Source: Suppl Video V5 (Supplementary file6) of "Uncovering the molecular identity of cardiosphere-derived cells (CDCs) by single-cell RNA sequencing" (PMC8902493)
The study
The authors compare cardiosphere-derived cells, grown from human heart biopsies, with cardiac fibroblasts and other heart cell types, and test what the extracellular vesicles (EVs) released by these cells do to other cardiac cells in culture.

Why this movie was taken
It appears to belong to the endothelial scratch assay (Videos V1-6). Primary human endothelial cells from patient vessels were treated with mitomycin C to prevent proliferation, and a scratch was made in the cell layer. Cells were then kept in full growth medium (positive control), serum-free medium (negative control), or serum-free medium with EVs from infant or adult cardiosphere-derived cells or fibroblasts. Which of these conditions is shown is not stated; file order alone does not settle it. Single greyscale panel of transmitted light, no fluorescent marker mentioned. The printed clock runs from day 0, 0:00 to day 2, 0:00 (48 h). A scale bar in µm is at lower left, its value hard to read.

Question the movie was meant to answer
How do the cells and the cell-free area behave over two days after the scratch in this condition?

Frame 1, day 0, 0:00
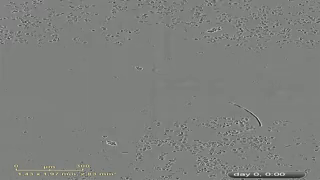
Endothelial cells normally line vessels as a single sheet, held together by VE-cadherin junctions and anchored to matrix through integrins. When a scratch removes their neighbours, cells at the free edge lose contact inhibition and polarise toward the gap. Rac-driven lamellipodia then pull them forward while followers stay coupled behind. Growth factors such as VEGF and FGF sustain this in other endothelial cultures, and serum withdrawal weakens both migration and survival. Because mitomycin C crosslinks DNA and blocks division, any closure here should come mainly from migration and spreading, so the assay asks how well the medium, or any EVs in it, supports movement. The condition is not stated, so the cells' behaviour cannot yet be credited to EVs.

At time zero the endothelium is freshly wounded: two banks of cells face a broad, nearly empty strip, with only a few isolated cells or remnants inside it. The banks themselves are patchy rather than a closed sheet, and one is almost bare along part of its length, so many cells already have free space beside them. Most cells look small and compact, without clear protrusions, perhaps still retracted after the scratch and washing, though fine lamellipodia would be hard to resolve here. No directed migration can be judged yet.

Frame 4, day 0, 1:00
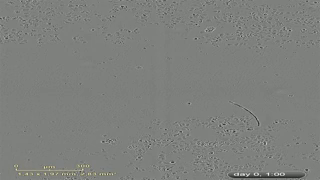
In this first hour the endothelium is probably re-spreading rather than migrating: the cell-free strip keeps essentially the same borders, and the bare patches within the banks persist. Across both banks the cells lose their crisp, compact outlines and become fainter and more finely textured, as expected if cells rounded by the scratch and washing re-engage integrins, assemble new adhesions and flatten, since thin cells bend transmitted light less. A focus or compression shift could contribute, because the inert curved fibre also looks thinner and paler, so flattening remains a tentative reading.

The few bright clumps, including those at the bank edges, also dim, perhaps as they settle or loosen. Some isolated bodies in the strip fade, shift or appear as small dark dots, more likely loose cells or remnants than pioneers leaving the edge. An hour is short for edge cells to polarise and advance measurably, so this delay does not yet distinguish rich medium, starvation or EV treatment.

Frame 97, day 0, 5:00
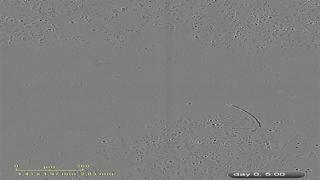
The endothelial cells have now spread and elongated, but they are rearranging within their banks more than invading the wound. In the lower bank, the granular clusters of the first hour have given way to thin, spindle-shaped outlines. These extend into the bare patch behind the edge, which has become smaller and less sharply bounded. The curved fibre is still crisp while the cells look thin, which strengthens the earlier reading of flattening over a focus shift.

Integrin adhesion and actin-driven protrusion probably underlie this spreading, with cells taking the nearest free space, whether it lies inside the bank or at the wound. Both wound borders have advanced little, if at all, and the strip remains essentially cell-free, so no coordinated front is evident after five hours.

Scattered compact, refractile cells stand out among the flattened ones. They may be poorly attached, contracted or dying; mitotic rounding is less likely after mitomycin C. Early spreading alone does not identify the treatment.

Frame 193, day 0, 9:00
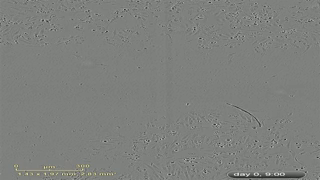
The endothelium is beginning to move into the wound, though only by a slow, uneven edge advance. Along the middle of the lower bank, the edge cells formed a flat, compact band at five hours; now they are looser, further into the gap, and many spindle-shaped cells point across the strip. This reorientation fits cells polarising toward free space, probably with Rac-driven protrusion in front and myosin contraction behind.

The upper edge shifts less, but at its wound-facing margin a few slender cells lie slightly ahead of the rest. Bare spaces persist behind the lower edge, so followers are not moving up as a tight sheet; weak or sparse junctions in this patchy layer could explain that. Most isolated bodies in the strip barely move, which supports remnants or poorly attached cells rather than pioneers.

Refractile cells remain scattered through both banks. Most of the gap is open, and this modest start still does not identify the treatment.

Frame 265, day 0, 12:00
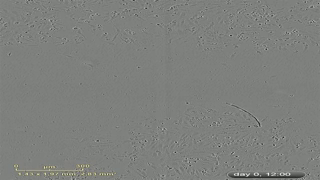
The endothelial cells are now gaining at least as much ground in the wound as inside their own bank. At the middle of the lower edge, spindle-shaped cells move roughly 50 to 100 µm further into the gap, about one cell length, and reach a compact body that had lain ahead of them. Inside that bank only a few bare spaces still fill, and some compact clusters loosen. The upper edge stays almost where it was. Once the nearest internal gaps are occupied, the open wound is probably the main free space left for cells at this edge to protrude into, so Rac-driven spreading now produces net advance there, though as loose individuals rather than a tight sheet.

Inside the strip near the upper bank, one or two slender cells change shape and position from hour to hour, so at least these are alive and motile. The compact bodies stay put. One new compact body appears near the upper edge in the last hour, too abruptly for crawling to be clear; it may be a detached cell that settled.

After 12 hours the wound remains mostly open, which by itself identifies no treatment.

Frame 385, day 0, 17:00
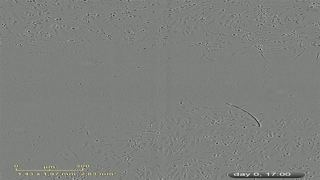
The endothelium's wound response now shows in the upper bank too, mostly as individual scouts rather than a moving sheet. From about 14:00 to 15:00, several long, thin cells appear at that edge and point into the gap, and by 17:00 some reach roughly a cell length past their neighbours. The elongation suggests stable front-rear polarity, probably with Rac-driven protrusion ahead and RhoA-myosin retraction behind. Because followers do not close up behind them, junctional coupling looks weak, though junctions cannot be seen here.

In the lower bank, spindle cells keep evening out and many lie roughly parallel, pointing toward the wound, while that edge gains only a little. Its nearly bare stretch now holds a few slender cells, so sparse regions are being colonised by single cells. Several compact bodies in mid-gap have not moved, supporting their reading as remnants or inert cells.

The layer remains alive and motile after 17 hours, but most of the wound is open, and serum-free, EV-treated or full medium all remain possible.

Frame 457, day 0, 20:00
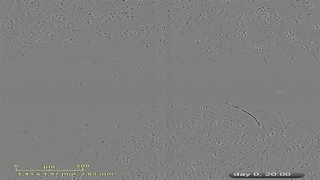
The endothelial scouts keep crawling, but their persistence is uneven, so speed along the edge exceeds net progress into the wound. At the upper edge, one slender cell moves a little further into the gap. Its neighbour, long and straight at 17:00, draws up its rear, shortens and bends, moving mostly sideways along the wound. This probably reflects a myosin-driven rear-retraction phase of the crawling cycle, in which old adhesions release behind the cell, rather than a failed advance. A few other slender cells now lie ahead of the middle of that edge.

The sparse lower stretch does not hold its gains. The upright cell that led there at 17:00 slants, shortens by 19:00 and fades by 20:00, and the outer part of the stretch holds fewer cells. Beside it, single cells do lie just ahead of the denser bank. A compact body at the middle of the lower edge, fixed until cells reached it, now shifts about 50 µm along with them, so it is probably cargo or a weakly attached cell being pulled. The mid-gap bodies, which no cell touches, stay put.

Most of the gap remains open after 20 hours. The cells remain motile, but this does not identify the treatment.

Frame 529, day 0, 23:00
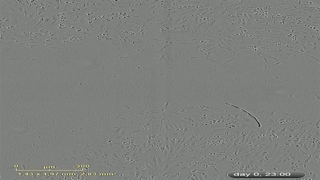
The scouts are now spending as much movement on finding each other as on entering the wound. At the upper edge, the bent cell that had been drifting sideways crawls on along the gap and swings round until its tip lies close to that of its slender neighbour, which has almost stopped advancing. Beside them, another pair of thin cells converges into a similar V. These meetings may rebuild cadherin contacts and begin a loose network, but chance encounters are equally possible, and contact inhibition of locomotion could still turn the cells away.

More slender cells now lie ahead of the middle of the upper edge. On the opposite side, one lower-edge cell turns upright and points into the gap by 22:00. In the sparse lower stretch, the outermost cells thin out further while the flank of the dense bank next to it extends, so cells there are regrouping near neighbours rather than spreading outward. A ring-like cluster in the upper bank opens out, so followers are rearranging too.

The mid-gap remains open, with no sheet-like front at 23 hours; the treatment remains unidentified.

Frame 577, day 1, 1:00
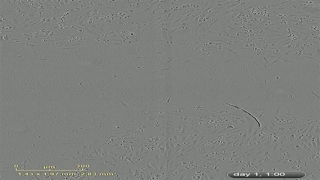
The endothelial scouts are completing crawling cycles one by one, while the banks behind them follow only loosely. The upright cell at the lower edge shows this best: by midnight it stretches into a long, thin line between its tip and a compact body at its rear. An hour later it has drawn up into a short, dense body with a fine tip still pointing into the gap, now clear of that rear body. Protrusion followed by myosin-driven release of rear adhesions would explain this, although the tip itself gains little ground.

On the fibre's side, a faint, thin cell in mid-gap is replaced between 23:00 and midnight, at the same place, by a compact refractile body. The simplest reading is that the cell rounded up, from contraction, loss of adhesion or early death; mitotic rounding is less likely after mitomycin C, and a settling loose cell cannot be excluded.

At the upper edge, one of the two V-shaped pairs still touches near its tips, while the other has come apart, which favours passing encounters over a stable network. Slender cells ahead of the middle of that edge lie obliquely to the wound, adding little closure. The outer sparse lower stretch gains almost nothing.

The central gap stays open at 25 hours, and the treatment remains unidentified.

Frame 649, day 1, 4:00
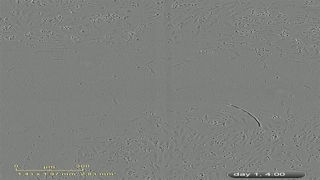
The endothelial scouts are now detached from the banks, and a few carry real displacement into the gap while one bank edge draws back behind them. The compact scout from the lower edge stretches out again by 2:00 and crawls on, ending about 100 µm further in than at 1:00, more than its own length. By 4:00 it is faint, flat and tilted obliquely, so its earlier rear release did lead into a new protrusive cycle. A second scout crawls alone nearby, ahead of the sparse lower stretch, and on the fibre's side another slender cell advances without visible followers.

The middle of the lower edge, the part that had led the early advance, has receded by some 50 to 75 µm since about 23:00, its cells lying more along the rim and drawing their compact bodies back with them. Myosin tension within the loosely attached bank, no longer held out by leaders, would explain this.

At the upper edge, the remaining V-shaped pair separates: one cell draws back toward the bank, while the other crawls toward a small compact body, bends, and shortens into a branched shape. This fits contact repulsion or simple repolarisation. Yet a new angled pair has formed ahead of the middle of that edge, so brief encounters continue.

Most of the gap remains open at 28 hours, without revealing the treatment.

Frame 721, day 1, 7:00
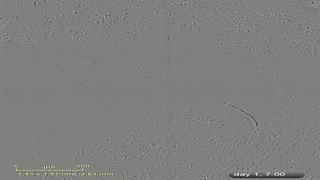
The endothelial scouts keep changing direction, so their motility still adds little closure. Both scouts that had detached from the lower edge show this. The one nearer the fibre stays where it had stopped, turning oblique, then upright at 6:00, then oblique again. The other, ahead of the sparse lower stretch, shortens by 5:00, becomes small and three-pointed at 6:00, then by 7:00 is a thin line parallel to the wound. Neither makes net advance. Competing protrusions followed by one dominant axis would explain this; with no neighbours left to touch, contact repulsion is less likely than spontaneous repolarisation.

The angled pair near the upper edge draws together into one compact branched outline by 6:00, then flattens sideways by 7:00. Whether these are two cells in brief contact or arms of one cell cannot be resolved. On the fibre's side, a slender outline stretches much longer across the gap.

The fibre itself shifts by about 8 µm along the lower edge while mid-gap bodies stay fixed, so attached cells may be tugging it. Both banks remain far apart at 31 hours, and the treatment remains unidentified.

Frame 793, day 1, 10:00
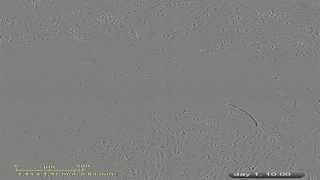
The scouts are still exploring one by one, and what looked like a single very long cell on the fibre's side now resolves into two. By 8:00 two spindle bodies are joined only by a very fine line, and by 9:00 they are clearly separate, one beside a compact mid-gap body. Two cells in end-to-end contact, or trailing a thin retraction fibre, explain this better than division after mitomycin C, so my earlier reading of one persistently stretching cell should be softened.

Near them, another long, straight cell shortens and darkens by 10:00, as expected if myosin contraction draws it in, while a neighbour becomes compact and upright.

At the middle of the upper edge, a cell turns upright at 8:00, then curves and stretches sideways; the scouts ahead of it also lie along the wound, adding little closure. In the sparse lower stretch, one slender cell now angles into the gap. At 34 hours the wound remains mostly open, without revealing the treatment.

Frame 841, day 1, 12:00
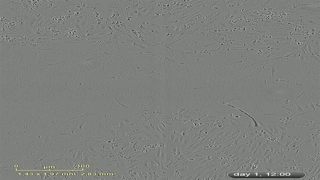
The endothelial cells at the middle of the upper edge are beginning to line up with one another, the nearest thing so far to a shared front. Between 10:00 and 12:00 a compact cluster there draws out obliquely, and slender cells ahead of it form a loose curved row that bows slightly into the gap. End-to-end contact guidance, perhaps with renewed cadherin contacts, could produce this, but junctions cannot be seen.

Elsewhere single cells still cycle. In mid-gap, a faint branched cell becomes one clear spindle slanting across the wound. A nearby compact body looks elongated by 11:00 and thin by 12:00; either it was a living cell, or a neighbour contracted against it, so calling all fixed bodies inert was too strong. On the fibre's side, scouts stretch upright and sideways, crowding that part of the gap. In the sparse lower stretch, the angled cell shortens instead of advancing.

At 36 hours most of the gap is still open, with no clue to the treatment.

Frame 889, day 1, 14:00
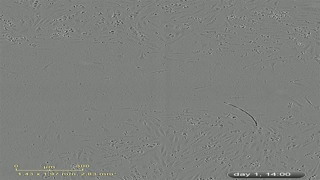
The endothelial cells at the middle of the upper edge lose their alignment, so the shared front did not last. By 14:00 the loose curved row has broken into separate straight cells, several lying along the wound, with one compact, branched cell beside them. Lasting cadherin coupling would probably have held the row together, so brief contact guidance fits better.

On the fibre's side, an upright scout that had met a compact body tilts by 13:00, then shortens and ends nearer the upper bank, a net retreat; contact repulsion is possible. The body does not stay behind unmoved: it shifts about 50 µm and by 14:00 sits at the fork of another slender cell that has reached it, so it is probably being carried. Close by, slender cells form a long, nearly continuous line, either end-to-end contact or chance overlap.

In mid-gap, a faint cell stretches into a longer slanting spindle, and the formerly compact body there shifts slightly and fades; it could be a living cell or cargo under a flatter neighbour. In the upper bank, a refractile cluster enlarges, perhaps as cells gather or contract under stress; death cannot be established.

The wound remains mostly open at 38 hours, and the treatment is still unidentified.

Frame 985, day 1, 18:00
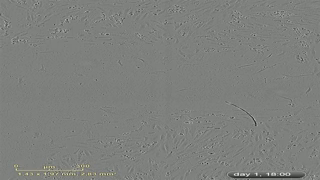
On the fibre's side, endothelial scouts gain ground despite changing direction, so turning does not always cancel advance. A straight scout widens at its front by 15:00, shortens by 16:00, then re-forms by 17:00 as a compact spindle on the opposite slant. It still advances more than a cell length, about 125 µm in four hours. Rear release followed by protrusion along a new axis would explain this. Its neighbour meets a refractile cluster, stands upright against it at 17:00, then slants obliquely into the gap, perhaps using the cluster as an anchor.

In mid-gap, the body that had faded is compact again by 16:00, some 70 to 90 µm from where it had long been fixed, with a faint flat cell attached to it; by 17:00 that cell stretches away, and by 18:00 the body is left alone and still. It was therefore probably dragged by a passing cell, so its displacement is not good evidence that the body itself is alive.

The long line of cells breaks into separate slanting spindles, favouring transient contact. At the middle of the upper edge, two curved cells move slightly ahead without followers, while a three-pointed mid-gap scout stays nearly in place. The refractile cluster in the upper bank persists. At 42 hours the wound remains mostly open, and the treatment is undetermined.

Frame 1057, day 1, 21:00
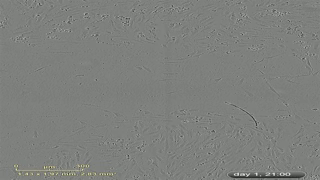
On the fibre's side, the endothelial scouts now link end to end closely enough to span much of the wound, the first near-crossing of the gap, though by a single file of cells rather than a sheet. The cell anchored at the refractile cluster straightens by 19:00 and lengthens toward the upper scouts. By 21:00 several thin segments and a compact body form a slanting line from near the lower edge almost to the upper scouts. Nearby, a cell from the upper bank reaches down and meets the end of a long cell lying along the wound. Cadherin contacts could stabilise this loose mesh, but earlier chains broke apart, so it may be transient.

A separate scout shows real persistence: it crawls diagonally almost 200 µm in three hours, more than two cell lengths, shortening only at the end. This roughly 65 µm per hour shows that these cells can move fast when they keep one direction, so limited closure reflects turning and poor following as much as slow crawling. The three-pointed mid-gap cell behaves differently: by 19:00 a compact, pinched upright outline lies some 50 µm to its side, and by 20:00 two short cells occupy that place. Two overlapping cells parting is likelier than division after mitomycin C, but the frames cannot settle it.

Elsewhere the wound stays mostly open at 45 hours; the treatment remains undetermined.

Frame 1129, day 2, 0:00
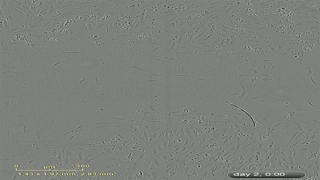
The endothelial file that nearly spanned the wound does not hold, so it was another transient contact rather than the start of a bridge. By 22:00 gaps open between its cells; by 23:00 they are short, separate spindles, and at 48 hours the cell nearest the lower edge has turned along the wound. Myosin-driven shortening pulling weak contacts apart, or contact repulsion, would explain this. The upper-bank cell that had met the long horizontal cell also comes free and moves roughly 100 µm further into the gap.

Above the fibre, a faint scout contracts into a small branched body, then re-extends as a curved, forked cell. Mid-wound, slender cells from the upper side lengthen into a new loose chain, while a few cells sit ahead of the lower edge, narrowing the gap locally.

After two days the endothelium remains motile and has partly populated the wound: by image texture, cells occupy or border about a third of the strip that was almost empty after the scratch, but mostly as scattered scouts. The dense banks themselves have advanced only about 100 µm over much of the front, more on the fibre's side, so the wound stays open. Limited closure could reflect serum starvation or sparse coupling; the medium is not stated, and no EV effect can be inferred.

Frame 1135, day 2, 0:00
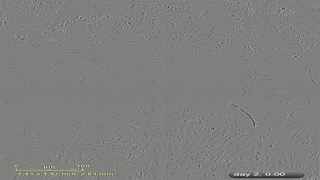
The endothelial cells show no change here because no biological time has passed: the clock stays at 48 h, and every scout, chain and edge cell keeps its shape and position. The recording has simply stopped on its last image, so this stillness does not mean that the cells have stopped migrating; up to the final hour they were still extending, shortening and turning.

The endpoint therefore stands as described: single, weakly coupled cells scattered ahead of two banks, with the wound still largely open. The loose mid-wound chain is caught at one moment, and since earlier chains broke within hours, its stability cannot be judged. Whether more time would have closed the gap, and which treatment these cells received, also remain unknown.

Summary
Endothelial cells at a wound lose neighbours, polarise and crawl, with actin-driven protrusion probably leading and myosin releasing the rear. With division blocked by mitomycin C, closure should depend mainly on migration and spreading. Here two patchy banks faced a gap of about 0.8 mm where both were dense, wider beside the sparse lower stretch. By 5:00 the compact cells had flattened into spindles, filling bare spaces inside their banks. The middle of the lower edge then advanced some 100 to 150 µm by about 20:00, but drew back 50 to 75 µm by day 1, 4:00. Scouts left the upper edge from about 14:00, and by day 1, 4:00 some crawled alone. Most stretched, shortened and turned repeatedly; one that kept its direction covered almost 200 µm in three hours. Brief alignments formed and broke: a curved row at day 1, 12:00 was gone by 14:00, and a file nearly spanning the wound at day 1, 21:00 separated within hours. At 48 h scattered cells occupied or bordered about a third of the original strip, but the dense banks had not met.

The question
Partly answered. In this condition the cells stay motile for two days and partly populate the wound, but do not close it. By image texture, the cell-free area falls from a little over half of the field to about a third, most of the gain coming from loose edge cells and scouts rather than a sheet. Time zero and day 0, 12:00 show filling and the first advance; day 1, 4:00 shows scouts ahead of a retreating lower edge; day 2, 0:00 shows a thinly populated gap. A companion movie of the series, with a denser layer and a narrower gap, looks closed by about 25 to 31 h, while four others stay open. Closure is therefore possible in this assay, and if all wells had mitomycin C, blocked division alone would not explain the open gap. The movies carry no treatment labels and start from different densities, so full medium, no serum and EVs cannot be told apart here; that needs labelled, density-matched replicates.

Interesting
1. The frames are stretched about 2.4-fold along the wound (300 µm bar against the printed 1.43 × 1.97 mm field). Corrected for this, the scouts clear enough to measure lie more often across or oblique to the wound than along it, so there is no sign of guidance by scratch grooves. I am sure of the stretch, less of the orientation, since resolution is poorer across the wound. Test: orientation maps on the original images.

2. Compact bodies fixed for hours shift when a cell reaches them (lower edge, day 0, 20:00; mid-gap, day 1, 11:00 to 17:00), and one refractile body appears where a thin cell had been at midnight of day 1. Crawling cells probably drag weakly attached or dead cells. I am fairly sure of the movements, not of the bodies' state. Test: propidium iodide or annexin V during imaging.

3. Chains and V-shaped pairs break within hours, and the banks follow poorly. In other endothelial wounds, leaders pull followers through tensile VE-cadherin junctions, and disturbing their turnover slows closure (PMC8110786). Weak coupling or contact repulsion could act here; I am fairly sure of the separations, not of the mechanism. Test: live VE-cadherin imaging at several seeding densities.

